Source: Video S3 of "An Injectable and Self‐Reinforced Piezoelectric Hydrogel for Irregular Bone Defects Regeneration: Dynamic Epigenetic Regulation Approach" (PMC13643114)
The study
The authors make a hydrogel from silk fibroin, tyramine-modified carboxymethyl cellulose and MXene-cellulose nanofibers (0.4% MC@TCR). Compressing it generates a voltage. They test how bone marrow stromal cells (BMSCs, apparently rat) respond. Cells sit in the centre of a ring-shaped gel; only the gel is compressed, not the cells.

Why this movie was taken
The file's caption gives no description. From the text and the frames, it is most likely one of the live time series of BMSCs loaded with Fluo-4 AM (green, brighter when intracellular calcium rises), imaged during hydrogel stimulation. The related endpoint experiment compared control, unstimulated gel, compressed gel, and both gel conditions with the calcium chelator BAPTA. Which condition this file shows is not stated and is unsure. Single panel, 100 frames, 512 by 512 pixels; no clock or scale bar is visible in the frames supplied, and frame interval and scale are not given.

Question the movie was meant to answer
Does intracellular calcium signal in these cells change over the recording, and if so, in which cells and when?

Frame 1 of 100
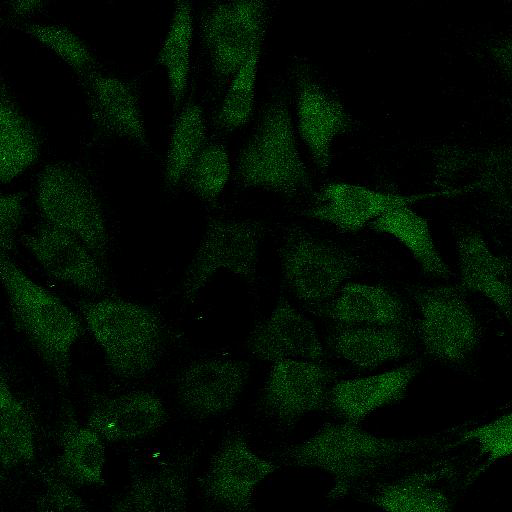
Bone marrow stromal cells hold cytosolic calcium near 100 nM, far below the extracellular level, by pumping it out across the plasma membrane and into the endoplasmic reticulum. That steep gradient lets a brief opening of membrane channels, or of IP3 receptors on the ER, act as a signal, and in other work calmodulin-dependent pathways carry such signals toward osteogenic gene expression. The experiment asks whether voltage from the compressed ring of gel can trigger calcium rises in cells that are not squeezed themselves, perhaps through voltage-gated channels. Which condition this file shows is unknown.

The cells appear to be at rest. They are spread, spindle-shaped to polygonal, and many lie close to neighbours, which could allow signals to pass between them. Fluo-4 is dim and diffuse throughout their cytoplasm, and several nuclei show as slightly darker ovals. No cell stands out with the intense signal expected of a large transient. The adjoining pair right of centre and a cell at the lower right edge are moderately brighter, but Fluo-4 is not ratiometric, so dye loading or cell thickness could explain this. The dark gaps may be cell-free or hold poorly loaded cells. Each cell's own baseline is therefore the fair reference for later changes.

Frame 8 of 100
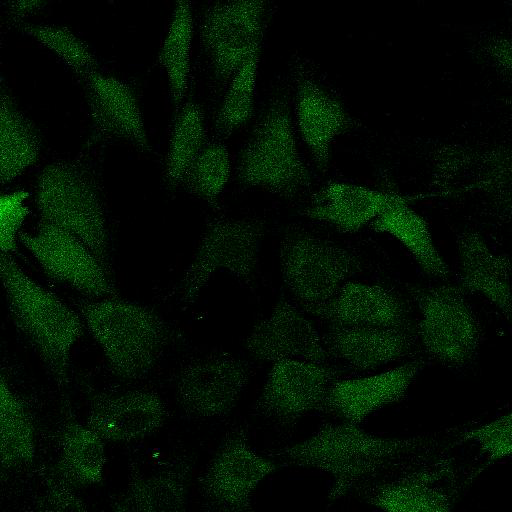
Two neighbouring stromal cells at the left edge have started calcium transients while most of the field stays near its starting level. The elongated cell brightens from about frame 4, reaches about four times its resting Fluo-4 signal near frame 7 and has begun to dim by frame 8. The partly visible cell beside it lags, climbing steeply from frame 6 and still rising. A spindle cell above them shows a smaller rise. Their outlines hold, so a calcium increase explains this better than movement or thickening. The elongated cell's darker nucleus fills in as it brightens, as expected if calcium passes through the nuclear pores.

The rise over a few frames probably reflects channel entry, IP3-driven ER release or both, and the early dimming suggests pumps are already clearing calcium. The stagger could mean spread through gap junctions or released ATP, or independent firing. A separate cell at the bottom edge has already flashed near frame 2 and is bright again at frame 8, and the lower-right edge cell has dimmed steadily from frame 1, so activity did not begin only at left. Stromal cells also oscillate spontaneously, so this does not yet implicate the gel.

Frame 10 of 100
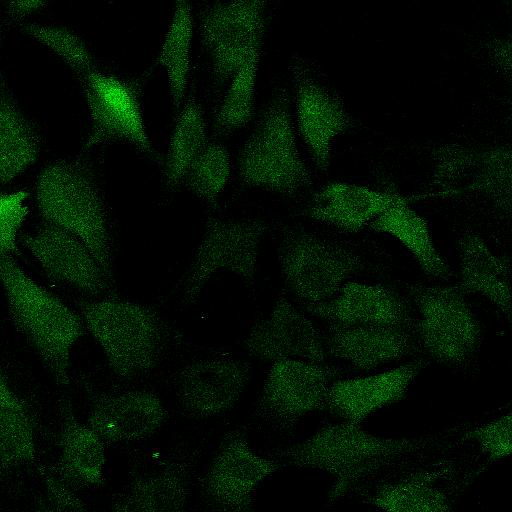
A third stromal cell, the spindle-shaped one toward the upper left, is now firing a strong calcium transient as the first responder recovers. Its Fluo-4 signal climbs modestly at frame 9 and steeply by frame 10, to about five times its starting level, and its fine processes become easier to see as calcium rises through them. The signal is strongest in the middle of the cell body, perhaps because calcium has entered the nucleus, though the cell is also thickest there.

The elongated cell has lost most of its rise by frame 10 but is still about twice its resting level. Its transient lasts about five frames at half height, which fits closure of the calcium source and clearance by SERCA and plasma-membrane pumps. The cell at the left edge remains high and is only starting to ease, so decay differs between cells.

The oval cell abutting the elongated one brightens slightly as its neighbour dims, which could be a weak relay through gap junctions. The spindle cell lies across a gap, so released ATP or independent firing are also plausible. Most other cells stay near baseline, arguing against a synchronous response of the whole field.

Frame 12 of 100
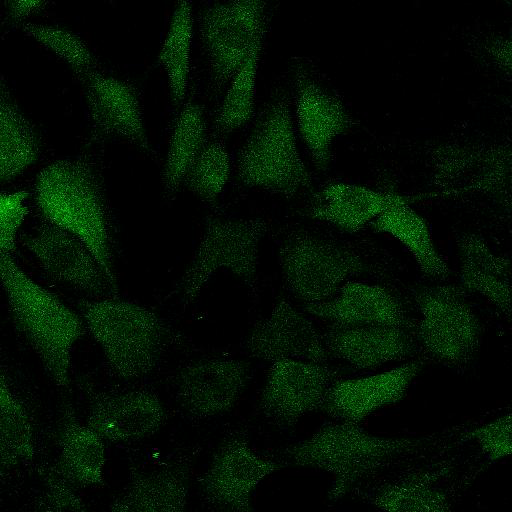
The oval stromal cell is now in a calcium rise of its own, while the spindle cell above it is already clearing calcium. In the oval cell, Fluo-4 brightens step by step from frame 10 to 12 across the cell body and into its tapering end, so the slight rise noted earlier was a real onset. Its climb is slower than the spindle cell's, which may reflect a weaker trigger or smaller calcium flux. Its elongated neighbour peaked about five frames earlier and is now dim. That order fits a delayed relay, but chance firing remains possible.

The spindle cell's cytoplasm dims first, leaving a compact bright oval at frame 11 that fades by frame 12. This favours nuclear calcium over thickness alone: pumps clear the cytosol, while nuclear calcium must first leave, largely through the pores. The left-edge cell declines slowly. Activity remains clustered on this side, with no clear transient elsewhere.

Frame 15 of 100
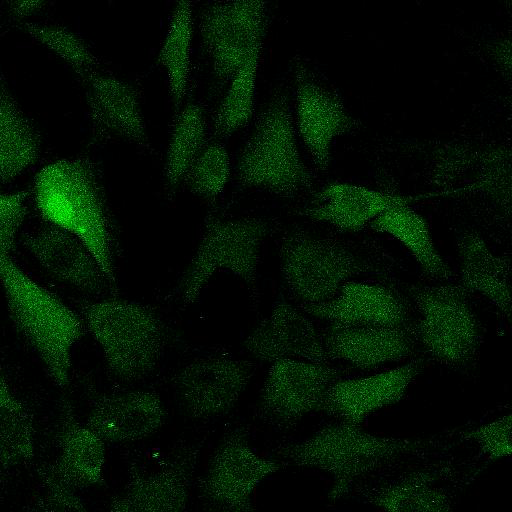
The oval stromal cell is still driving its calcium upward, now most strongly in what is probably its nucleus. From frame 13, a compact oval brightens within the cell body and becomes sharply defined by frame 15, while Fluo-4 in the surrounding cytoplasm and tapering end rises less. Calcium probably enters through nuclear pores, and the nucleus has little ER of its own to take it back up. Fluo-4 can also fluoresce more strongly in nuclei, so this contrast does not prove a higher nuclear concentration. Because it appears during the rise, slow nuclear clearance cannot be the only cause of such contrast in the spindle cell. A small spot at the cell's lower margin also brightens, perhaps a local release site or dye trapped in an organelle.

The left-edge cell drops towards baseline and the spindle cell is now dim, consistent with calcium clearance. The elongated neighbour stays dim despite touching the oval cell, so no return relay is visible. Slower rises are under way elsewhere: the large spindle cell below the elongated one and the arch-shaped cell across the gap have each reached about twice their starting signal. Recruitment is therefore spreading beyond the first group, with each cell starting at its own time.

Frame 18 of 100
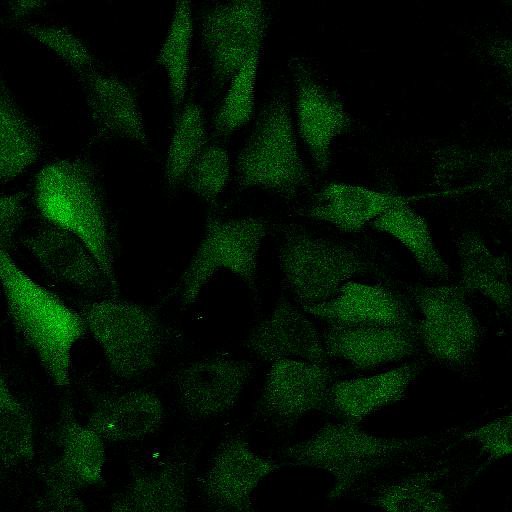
Calcium activity is spreading beyond the left-hand stromal cells as the oval cell begins to recover. The large spindle cell below the elongated one, already rising since about frame 9, climbs through its whole cell body to more than three times its starting Fluo-4 level by frame 18, and its outline barely changes. The arch-shaped central cell nearly doubles again from frame 15, to almost four times its starting level. In two stacked cells farther right, the right-hand pair, the upper one has doubled and the lower one is following; the slender cell at upper centre and a small cell at lower left also brighten. These climbs over many frames suggest sustained influx or ER release, slower than in the first responders.

The elongated cell lies between two active neighbours yet stays dim. It may be refractory after its own transient, with inactivated IP3 receptors or partly emptied stores; it could still pass on IP3 or ATP silently, but independent firing fits too.

The oval cell peaked around frames 15 to 16 and is clearing slowly, with its probable nucleus still brightest. Its marginal spot fades with it, making an inert dye deposit less likely.

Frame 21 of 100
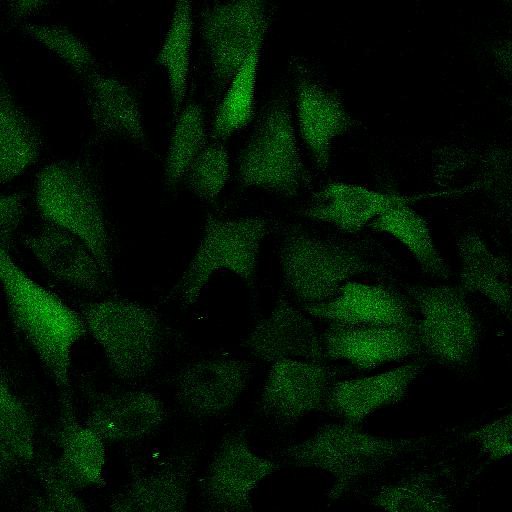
Calcium is now raised in stromal cells across much of the field, each at a different stage of its own transient. The slender spindle cell at upper centre climbs steeply from about frame 19 to 21, mainly along its cell body. Both cells of the right-hand pair reach nearly three times their starting Fluo-4 level: the upper one led and is near its peak, while the lower one is still rising. The arch-shaped central cell peaked near frame 19 and is easing, and the small lower-left cell is still climbing.

These responders lie between and beyond the first ones and tend to fire later with distance from the left-hand group. A diffusing signal such as ATP, gap-junction relay or a shared stimulus acting on cells of different sensitivity could produce that loose order. Some cells in between barely change, so this is not a continuous wave front, and independent firing remains possible.

The oval cell's probable nucleus fades over these frames as calcium drains through the pores and cytosolic pumps remove it, but the cell is still about twice its resting level. The large spindle cell peaked near frame 19 and has begun to fall, so clearance is overtaking its source.

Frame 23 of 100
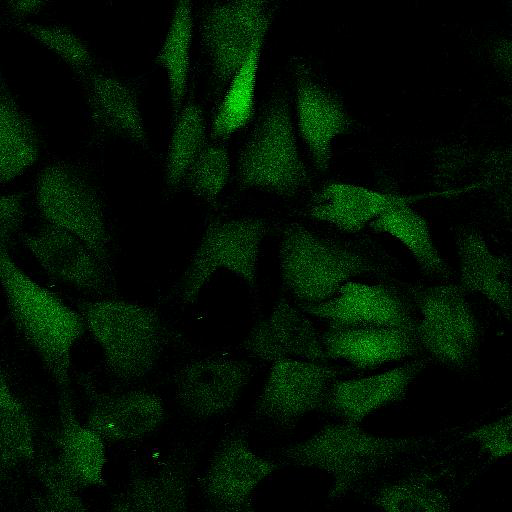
The left-hand stromal cells are now clearing calcium while the slender spindle cell at upper centre carries the strongest signal. Its Fluo-4 reaches nearly five times its starting level at frame 23 and gathers into a bright patch in the middle of the cell body, probably calcium reaching the nucleus, though the cell is also thickest there.

The large spindle cell at left dims evenly from frame 21 to 23 without changing outline, so its calcium source has probably begun to shut off, letting SERCA and plasma-membrane pumps prevail. The oval cell also approaches its resting level.

The lower cell of the right-hand pair is at about three times its starting level, as strong a transient as its upper partner's one frame earlier; the two rose at slightly different times, which close coupling or a shared trigger could both explain. Above that pair, the cell beside the long thin process brightens and its darker nucleus fills in, a slow new onset. The broad cell next to the pair and the right-edge cell have also begun to rise. Recruitment is thus still continuing toward that side as the first group falls quiet.

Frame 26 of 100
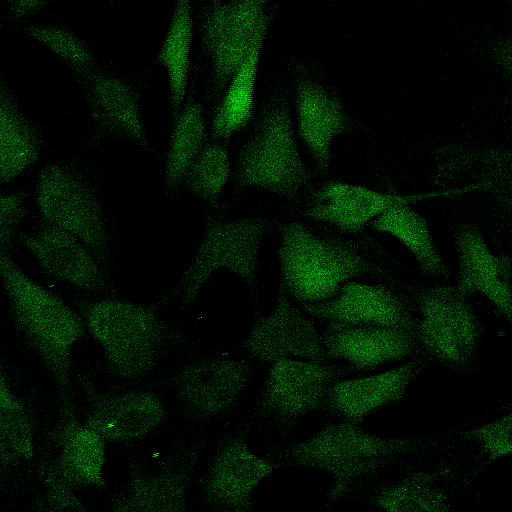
Two more stromal cells on the right side now carry strong calcium rises, while the slender spindle cell at upper centre passes its peak. The broad cell just above and left of the right-hand pair, climbing since about frame 21, reaches four times its starting Fluo-4 level by frame 26, most strongly in its thick lower part. The elongated cell near the right edge rises faster, tripling between frames 22 and 26 along its whole body. Both hold their outlines, so influx or ER release explains this better than movement. They do not touch, but both follow the right-hand pair, which peaked at frames 22 to 23; the rounded cell beyond the pair changes much less. A relay from the pair, a shared diffusible signal and independent firing all remain possible.

The slender cell fades from about frame 24, so clearance now outpaces its calcium source. The large cell against its upper end brightens slightly, perhaps a weak relay. The lower cell of the pair dims as its transient ends, and the arch-shaped cell is close to rest. The cell beside the thin process holds its raised level, so calcium supply and clearance are nearly balanced there.

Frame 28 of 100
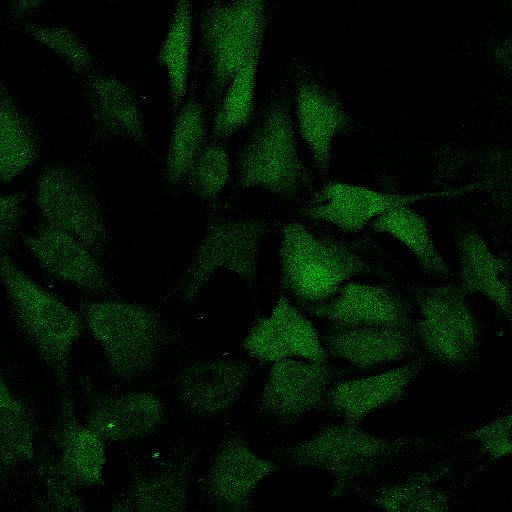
A triangular stromal cell just below the broad cell has switched on a sharp calcium transient. It was among the dimmest cells at frame 26, rises slightly at frame 27 and jumps by frame 28 across its whole body, including its pointed tip. So fast and uniform a rise suggests regenerative release, probably IP3 receptors opening one another as calcium climbs, although channel entry could contribute. Its outline stays put as the dim cell fills in, so movement does not explain the change.

The broad cell, sitting against it, began rising about six frames earlier and is now at its peak, making a relay through gap junctions or ATP plausible. The right-hand pair, which also borders these cells, fired just before them, so the triangular cell could equally be the latest in a series of staggered responders; coincidence remains possible. The broad cell's signal gathers into a rounded lower patch, probably the nucleus.

The lower cell of the right-hand pair, the slender cell and the right-edge cell are all dimming, so clearance now dominates there; the right-edge cell's rise was brief. The large upper cell and the cell beside the thin process are still slowly climbing.

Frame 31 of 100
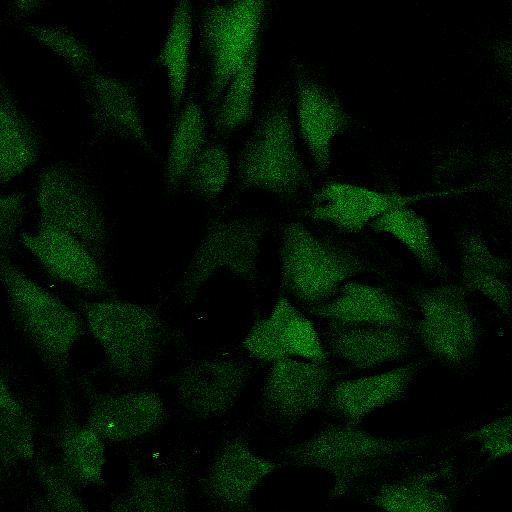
The triangular stromal cell has carried its calcium rise into what is probably its nucleus, while the broad cell above it recovers. Its Fluo-4 was nearly even across the cell at frame 28, but by frame 29 a sharply bounded oval outshines the cytoplasm, and it persists with slight fading to frame 31. The one-frame lag fits calcium rising in the cytosol first and then entering through nuclear pores, although the dye's stronger nuclear response may exaggerate the contrast. The broad cell loses its bright patch steadily, so pumps now outpace its calcium source, but at frame 31 it still holds nearly three times its resting signal.

At left, the elongated cell, among the first responders, fires again, peaking around frames 30 to 31, about 23 frames after its first peak and almost as strongly. It climbs over three to four frames, as before, so its stores and channels have probably recovered enough for repeated signalling. Its touching neighbours show no matching rise, favouring an intrinsic oscillation, though a shared stimulus remains possible. The large upper cell has reached about three times its starting level as the slender cell below it fades, which strengthens the possible relay without proving it. The cell at the bottom edge is also firing again.

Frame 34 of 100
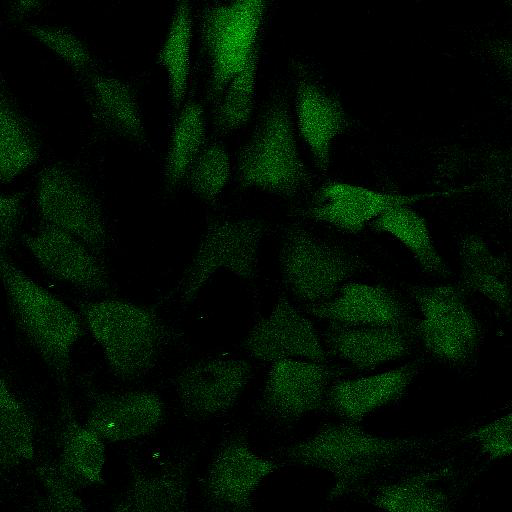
The triangular stromal cell has nearly finished its calcium transient, with pumps returning it close to a dim resting level about six frames after its jump. Fluo-4 falls in cytoplasm and probable nucleus together from frame 31; the nuclear oval is fainter but still distinct at frame 33 and barely visible at 34. Nuclear calcium can therefore drain nearly as fast as the cytosol is cleared. The broad cell above also keeps fading and is close to rest at frame 34.

At left, the elongated cell's second rise ends just as quickly. Its two brief transients fit an intrinsic oscillator in which release stops itself, probably through IP3-receptor inactivation, but two events do not establish a rhythm. The cell at the bottom edge also completes a brief transient that peaked near frame 32.

The cell touching the triangular cell's base stays level as it recovers, so no onward relay is visible there. The large upper cell stays active, its signal gathering into a central patch, probably the nucleus, while the slender cell below dims further. The cell beside the thin process also remains bright, so its calcium supply outlasts the short transients around it.

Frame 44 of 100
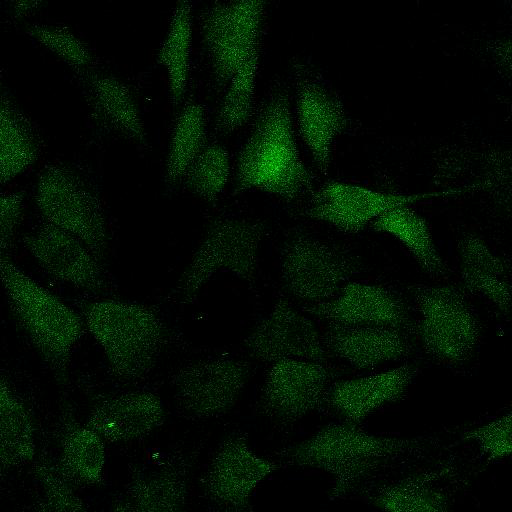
The spindle-shaped stromal cell toward the upper left has fired a second calcium transient, about 30 frames after its first. Its Fluo-4 rises by frame 39, peaks near frame 41 with a compact central oval, probably the nucleus, and is nearly back to baseline by frame 44. The rise and recovery resemble its first response, suggesting that its stores refilled and its release machinery reset. The elongated cell repeated after about 23 frames, so the two do not share an interval. This favours cell-specific oscillators, although a common stimulus could still set how readily they fire.

The broad-based cell at upper centre behaves differently: it climbs slowly from about frame 37, then gathers a strong signal low in its body by frame 44, probably around or within its nucleus. Calcium release or entry still outpaces its pumps. The large upper cell meanwhile declines after about frame 36. A relay is possible, but the slender cell between them shows no matching rise. Most other cells stay near baseline.

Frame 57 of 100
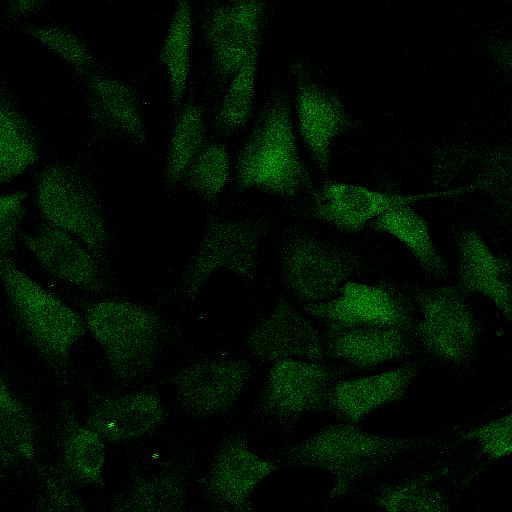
The elongated stromal cell at left fires a third calcium transient, peaking near frame 52 and near baseline by frame 57. Its peaks fall roughly 23 and 22 frames apart, strengthening the case for a cell-specific oscillator, probably timed by IP3-receptor recovery and store refilling. The right-edge cell is also firing again, about 31 frames after its first peak, and a partly visible left-edge cell is brighter by frame 57.

The upper cell of the right-hand pair climbs more slowly from about frame 49 to a second peak near frames 53 to 57, while its lower partner rises only a little, so the signal is not freely shared between them.

The broad-based cell stays high to about frame 51, then eases only partly, suggesting that calcium entry or release persists against its pumps. The cell with the thin process reveals a darker nucleus as its long-raised signal falls back to its starting level, probably nuclear calcium draining while organelle-trapped dye keeps its cytoplasm brighter. The field still does not fire together, and a gel effect remains unproven.

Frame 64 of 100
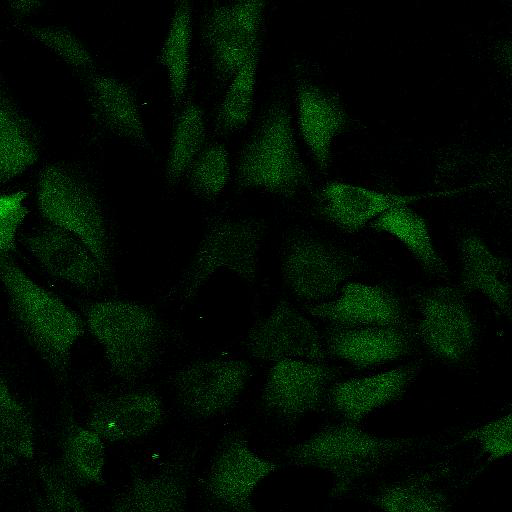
The left-edge stromal cell fires a second strong calcium transient, over 50 frames after its first. Its Fluo-4 is already rising by frame 59, is intense by frame 61 and stays high at frame 64, so release or entry still outpaces its pumps. The oval cell beside it follows with a weaker, slower rise, clearest at frames 63 to 64. The left-edge cell also preceded the oval cell in their first responses, which strengthens the case for a gap-junction or ATP relay between them. The elongated cell stays dim this time, with its nucleus dark again, so its firing is not needed for that order; chance remains possible.

In the right-hand pair, the lower cell brightens modestly as its partner eases, so weak, delayed coupling is possible despite their earlier mismatch. The right-edge cell ends another brief transient, and the broad-based cell loses its central patch as clearance finally overtakes its long calcium supply.

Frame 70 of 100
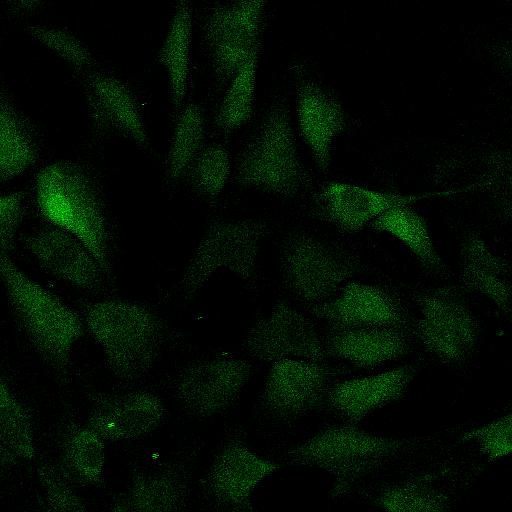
The oval stromal cell is now driving a strong second calcium transient while the left-edge cell beside it recovers, so the rise I called weak at frame 64 was only its early phase. Fluo-4 climbs steadily through its cell body and tapering end, then from about frame 68 gathers into a compact oval, probably the nucleus, that is sharply bounded by frame 70. This repeats its first response: cytosolic calcium rises slowly, then nuclear signal dominates. The left-edge cell fades over the same frames as pumps overtake its calcium source. Its lead of several frames resembles the first episode, which strengthens the case for a gap-junction or ATP relay, though two pairings could still be coincidence. The elongated cell, touching the oval one, stays dim, so any coupling is selective.

The upper-left spindle cell brightens modestly by frame 70, perhaps beginning a third transient about 30 frames after its second, as an intrinsic oscillator would. The slender upper-centre cell also rises slightly, its darker nucleus filling in.

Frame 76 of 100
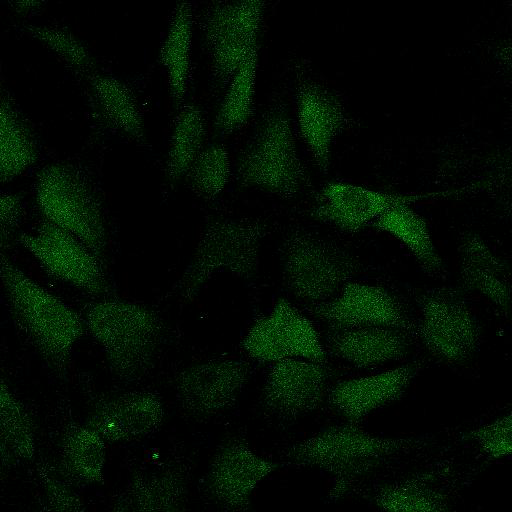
The upper-left spindle cell has completed a third calcium transient, so the weak rise at frame 70 was a real onset. Fluo-4 peaks around frames 72 to 73, strongest over its probable nucleus, and is near baseline by frame 76. Its peaks are now 31 to 32 frames apart twice running. The elongated cell also fires again, rising from about frame 73 to a peak near frame 75 almost as strong as its earlier ones, as its dark nucleus fills in, about 23 frames after its third peak. Each cell thus keeps its own approximate period, as expected if store refilling and IP3-receptor recovery set the pace. The elongated cell's neighbour, the oval cell, is losing its nuclear signal, so its activity may have helped but is not needed to explain the timing.

The triangular cell rises slightly at frame 75 and jumps across its whole body at frame 76, its second abrupt onset, about 48 frames after the first. The broad cell above stays dim this time, which weakens the relay I suggested at frame 28.

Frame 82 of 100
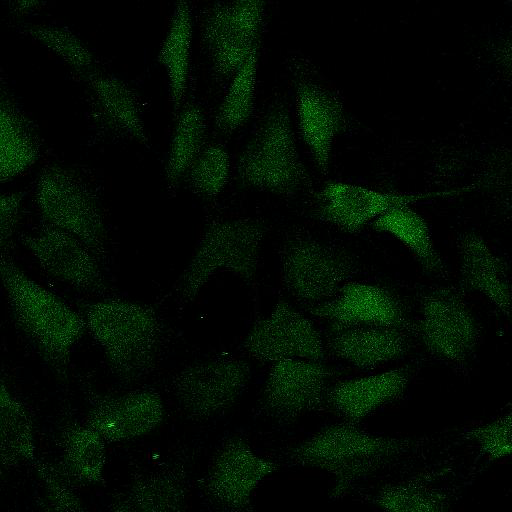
The triangular stromal cell repeats almost the whole course of its first calcium transient, which suggests a stereotyped release-and-recovery cycle. Fluo-4 is even across the cell at frame 76, but a sharply bounded oval, probably the nucleus, outshines the cytoplasm at frame 77. That oval weakens from frame 79, and the cell is nearly dim by frame 82, with only a faint oval left, again about six frames after its jump. This fits cytosolic release followed by nuclear entry, then self-limiting closure of IP3 receptors and clearance by pumps. The broad cell above stays dim, and the cell at its base again shows no clear response, so no relay to or from the triangular cell is visible in this cycle.

At left, the elongated cell ends its fourth transient as the oval cell also returns towards baseline. The lower-left cell with the bright spot rises to well over one and a half times its resting signal by frame 82 as its darker nucleus fills in, a gradual repeat of a similar rise it made near frame 31. The upper cell of the right-hand pair also strengthens slightly, while its partner changes little. Activity remains asynchronous.

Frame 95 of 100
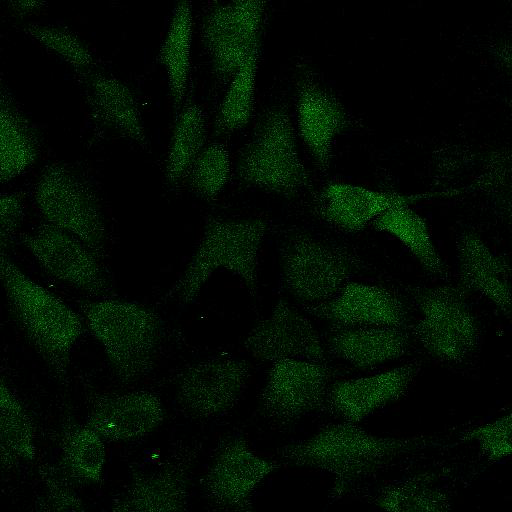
The stromal cells have entered a quieter phase, with clearance outpacing calcium supply in most of them. The right-edge cell is the main exception: its Fluo-4 more than doubles, evenly, by frame 89 and has eased by frames 93 to 95. This third brief rise comes about 32 frames after its second, as the second did about 31 after the first, so this cell too probably times its signals through store refilling and IP3-receptor recovery. Cells nearby show no matching rise.

The triangular cell returns fully to rest by about frame 84. The upper cell of the right-hand pair eases after about frame 85, and the lower-left cell with the bright spot peaks around frames 84 to 86, then shows its dark nucleus again. The arch-shaped central cell climbs slowly from about frame 86 and has roughly doubled by frame 95, a second rise about 75 frames after its first, suggesting gentle influx or release rather than an abrupt discharge. The elongated cell, due for a fifth transient about now by its earlier intervals, has barely begun to brighten at frame 95. The quiet may simply reflect several oscillators resting together.

